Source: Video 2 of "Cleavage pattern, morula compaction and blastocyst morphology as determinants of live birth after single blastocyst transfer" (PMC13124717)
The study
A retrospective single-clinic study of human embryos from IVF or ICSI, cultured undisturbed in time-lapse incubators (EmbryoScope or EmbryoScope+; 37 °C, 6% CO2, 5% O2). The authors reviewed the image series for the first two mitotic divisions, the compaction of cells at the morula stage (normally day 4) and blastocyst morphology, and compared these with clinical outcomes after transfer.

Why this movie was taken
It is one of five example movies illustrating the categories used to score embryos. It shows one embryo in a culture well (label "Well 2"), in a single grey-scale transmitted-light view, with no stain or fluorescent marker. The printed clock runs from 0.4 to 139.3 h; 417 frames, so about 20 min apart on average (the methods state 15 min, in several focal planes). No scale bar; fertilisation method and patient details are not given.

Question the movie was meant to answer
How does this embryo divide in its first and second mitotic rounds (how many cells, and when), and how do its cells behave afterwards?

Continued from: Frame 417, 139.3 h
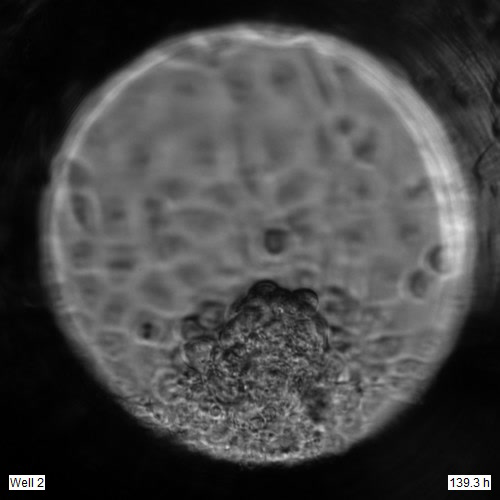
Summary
A human embryo first divides its stored egg cytoplasm without growing, then sorts its cells into a fluid-pumping outer layer and an inner cell mass. Here a probable second polar body appeared at 2.7 h, two pronuclei lay together by about 8 h, and their envelopes broke down at 18.4–18.8 h. Two cells were present at 20.5 h, four by 30.9 h, about eight by 46 h and 14–16 by 64 h. The pause of about 19 h between the start of the third and fourth rounds, and the passage beyond eight cells, fit genome activation, though transcription was not shown.

Compaction began near 77 h, was interrupted by further divisions, and was complete in appearance by 84 h, probably as cortical contractility and E-cadherin adhesion pressed the cells together. A cavity opened from about 92 h. The trophectoderm sealed well enough to stretch the zona thin, but not continuously: the embryo lost roughly two-thirds of its volume between 118.3 and 119.0 h and refilled within about an hour. It began hatching by 120.6 h and was probably free of the zona by 123.3 h. It collapsed again between 127.3 and 127.6 h and refilled once more. At 139.3 h a broad trophectoderm surrounds a cohesive inner cell mass.

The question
The first round gave two cells through one clean furrow at 20.5 h. The lower cell then became lobed until 22.2 h and smooth again by 22.8 h. The second round gave four outlines by 30.9 h, both cells dividing within about 20 minutes. A fifth, smaller outline stood out from one cell from 31.2 h and blended back by 34.6 h. Cortical lobing explains both episodes best, but without nuclei a briefly separated cell that re-fused cannot be excluded. Rounds about 10–11 h apart argue against rapid direct cleavage; timing alone cannot prove normal chromosome segregation.

Later behaviour is clearer: about eight cells at 49.7 h, a compacted morula by 84 h with no cell clearly left outside it, an expanded blastocyst at 106.3 h, a collapse and refilling, and probable complete hatching.

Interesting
1. Lobes formed after each of the first two cleavages and were then resorbed. Residual actomyosin flow after the ring closes may ruffle the cortex, or small cells may have re-fused. Confidence in the lobing is high, in ruffling moderate. Minute-scale imaging of chromosomes, membrane and myosin in donated research embryos would separate them.

2. The inner cell mass changed from a tethered wedge to an oval at 100.0–101.0 h, as the embryo shrank by about 5% in diameter and while a strand still crossed the cavity. Wall tension may therefore shape the mass more than the strand does. Confidence is low to moderate, because rotation also alters shape. Puncturing the cavity or laser-cutting strands, and measuring recoil, would test this.

3. A deep collapse came less than two hours before hatching began. Losing and regaining pressure may have helped to open the zona, or an unseen breach and the leak may share a cause. The link is weak, since this is one embryo and neither breach nor leak was seen. Dextran leakage, junction reporters and zona imaging across many embryos could order the events.

